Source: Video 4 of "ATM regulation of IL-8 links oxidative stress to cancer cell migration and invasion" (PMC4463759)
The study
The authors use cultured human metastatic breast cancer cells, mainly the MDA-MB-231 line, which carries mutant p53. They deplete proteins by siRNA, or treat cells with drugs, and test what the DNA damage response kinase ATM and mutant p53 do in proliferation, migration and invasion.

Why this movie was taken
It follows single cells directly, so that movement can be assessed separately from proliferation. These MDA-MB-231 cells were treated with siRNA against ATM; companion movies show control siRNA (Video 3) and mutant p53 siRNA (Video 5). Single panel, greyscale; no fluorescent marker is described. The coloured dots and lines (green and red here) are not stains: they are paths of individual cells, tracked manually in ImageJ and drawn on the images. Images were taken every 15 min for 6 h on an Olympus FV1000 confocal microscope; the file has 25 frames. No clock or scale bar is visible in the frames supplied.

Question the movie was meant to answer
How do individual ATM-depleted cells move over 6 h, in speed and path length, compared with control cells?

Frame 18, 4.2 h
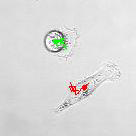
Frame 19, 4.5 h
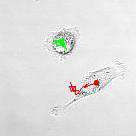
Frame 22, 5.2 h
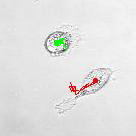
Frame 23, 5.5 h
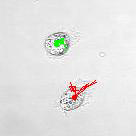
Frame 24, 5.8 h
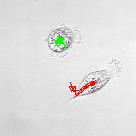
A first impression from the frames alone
Back-and-forth swings of the cell body that grow in size, close to the sampling limit. Seen: from about 4.0 h the tracked centre reverses at nearly every frame or every second frame along one axis. The swings grow from a small slip at 4.2 h, to under one round-cell diameter at 4.5-5.2 h, to about one compact-body width or slightly more at 5.5, 5.8 and 6.0 h. The front fan is present at 4.2-4.5 h, absent at 4.8 h, present at 5.0 h, absent at 5.2-5.5 h, present at 5.8 h and absent at 6.0 h. Before about 3.5 h the same cell's steps were only a fraction of a diameter. Known: cells with two competing adhesive ends can oscillate through feedback between Rac-driven protrusion, Rho/myosin contraction and adhesion. Inference: this may be a two-ended mechanical or Rac/Rho oscillator gaining amplitude, not random reversal. With 15 min sampling, an apparent period of roughly 30-45 min could be an alias of something faster.

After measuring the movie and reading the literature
Stretched cancer cell shuttles along its own length
In the last two hours of the movie, one of two ATM-depleted breast cancer cells stretches out and its body jumps back and forth along its length by up to about one body width; the movement is real, but there are too few swings to show a clock or a role for ATM, and this cell line is already known to do similar things.

What could not be tested comes first: with one image every 15 min, nine large steps and one cell, neither a rhythm, nor a Rac/Rho mechanism, nor a role for ATM can be established here.

What is seen: one of two ATM-depleted cells changes behaviour. For about three hours it is compact and jitters by a few pixels. It then stretches to nearly twice its length, grows a fan at each end, and its body starts to move back and forth along that axis. The largest moves, in the last 45 minutes, are 23-27 pixels, roughly 12-14 micrometres (scale approximate). The hand-placed dot is not to blame: the segmented body and overlay-free texture measures reverse in the same 7 of 8 turns, and static debris shows no matching drift. The fan sequence is as the first reader described.

The stronger reading, an oscillator gaining amplitude, is not established. The cell turns nearly every frame, so the sampling interval sets the apparent period. Seven reversals in eight is not unusual for random positions in a bounded range (p=0.17). Growth looks good at first (r=0.77, p=0.009) but disappears without the last three steps, and a non-oscillating cell whose scatter widens would give as impressive a stretch about one time in seven.

What fits best is a tug-of-war: a stretched cell held at both ends lets go at one and the body moves to the other. In frame 22 the body is forward with a broad fan behind; in 23 it lies over that rear region; in 24 it is forward again. Release and contraction are inferred. Stretching alone is not sufficient: frames 14-15 are long with almost no movement, and the biggest swings end in fairly compact shapes.

Nor can this be pinned on ATM. One of two control cells makes single jumps as large, near a neighbour. The elongated mutant-p53-depleted cell has two fans but hardly moves. No sustained series was found in the four other movies.

The paper prints this track in Fig 3D and averages speed and path in Fig 3E without describing reversals. MDA-MB-231 cells on lanes are known to enter a spread state with both ends oscillating and to reverse spontaneously; growing oscillations are known in MDCK cells following their own footprints. This is a small new case of a known behaviour. One caution: 69% of this cell's path comes from nine late, mostly self-cancelling steps, so its path length does not measure travel.

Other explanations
1. True autonomous oscillator gaining amplitude (about 0.12): for, 7 of 8 turns alternate, growth r=0.77; against, three to four cycles, turns at the sampling limit, reversals not beyond chance for bounded positions (p=0.17), growth carried by the last three steps, the two tips not linked (r=0.11, though tip positions are partly contaminated).
2. Self-laid path memory, where a cell returns to covered ground and overshoots (about 0.1): for, the front fan returns to about the same place in frames 18-19, 21 and 24 (tip 48-55 px), and growing oscillation by this route is published in MDCK cells; against, there the period grows with amplitude at constant speed, whereas here step size grows and reversal interval does not; no footprint is visible and no conditioned-surface test exists.
3. Click error or drift: rejected for the late swings by overlay-free measures and static debris. It can explain high reversal fractions among tiny steps: the Video 5 green cell shows 8 of 8 reversals with steps of at most about 5 px.
4. Caused by ATM loss: not testable; 1 of 2 siATM cells swings, and 1 of 2 control cells makes comparable single jumps.
5. Aliasing of faster movement: cannot be excluded at 15 min.

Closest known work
Nearest: PMC11062138 (opened by passages; review): single MDA-MB-231 cells on fibronectin lanes switch spontaneously between four states, including 'spread oscillatory' with both ends oscillating; long-lasting rear protrusion raises the chance of reversal. Same: cell line, two-ended elongated shape, reversals. Left as new: one episode on an unpatterned dish after ATM siRNA, with body swings that are larger at the end.
PMC8257581 (opened by passages): MDCK cells on lanes oscillate with amplitude rising in time because cells are drawn to their own footprints; RPE1 oscillate without growth. Same: growing back-and-forth. Differs: cell type, lanes, up to 20 h periods, period also grows.
PMC12392504 (opened by passages): MDA-MB-231 cells hop in a limit cycle on two-square patterns and show a two-protrusion tug-of-war with small fluctuations on rectangles. Same: line and tug-of-war. Differs: sustained hopping needs a constriction.
PMC7380942 (opened by passages): Rac1/RhoA oscillations and front-to-rear waves in MDA-MB-231; the proposed mechanism, not whole-body swings.
PMC9395190 (abstract only): competing front/back protrusion-retraction in 3D cells.

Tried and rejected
Drift, repeated frames and click error as causes of the late swings. A see-saw of the two tips (r=0.11; weak data). A significant period: not supported. The idea that longer cells simply take bigger steps: contradicted by frames 14-15, 23 and 25. Automatic tracking of Video 3 green after frame 17 and red at frames 22-23 gave 50-70 px jumps that look like dot-detection errors among overlapping trails, so those values were not used. A search for a link between ATM and polarity oscillation found nothing close.

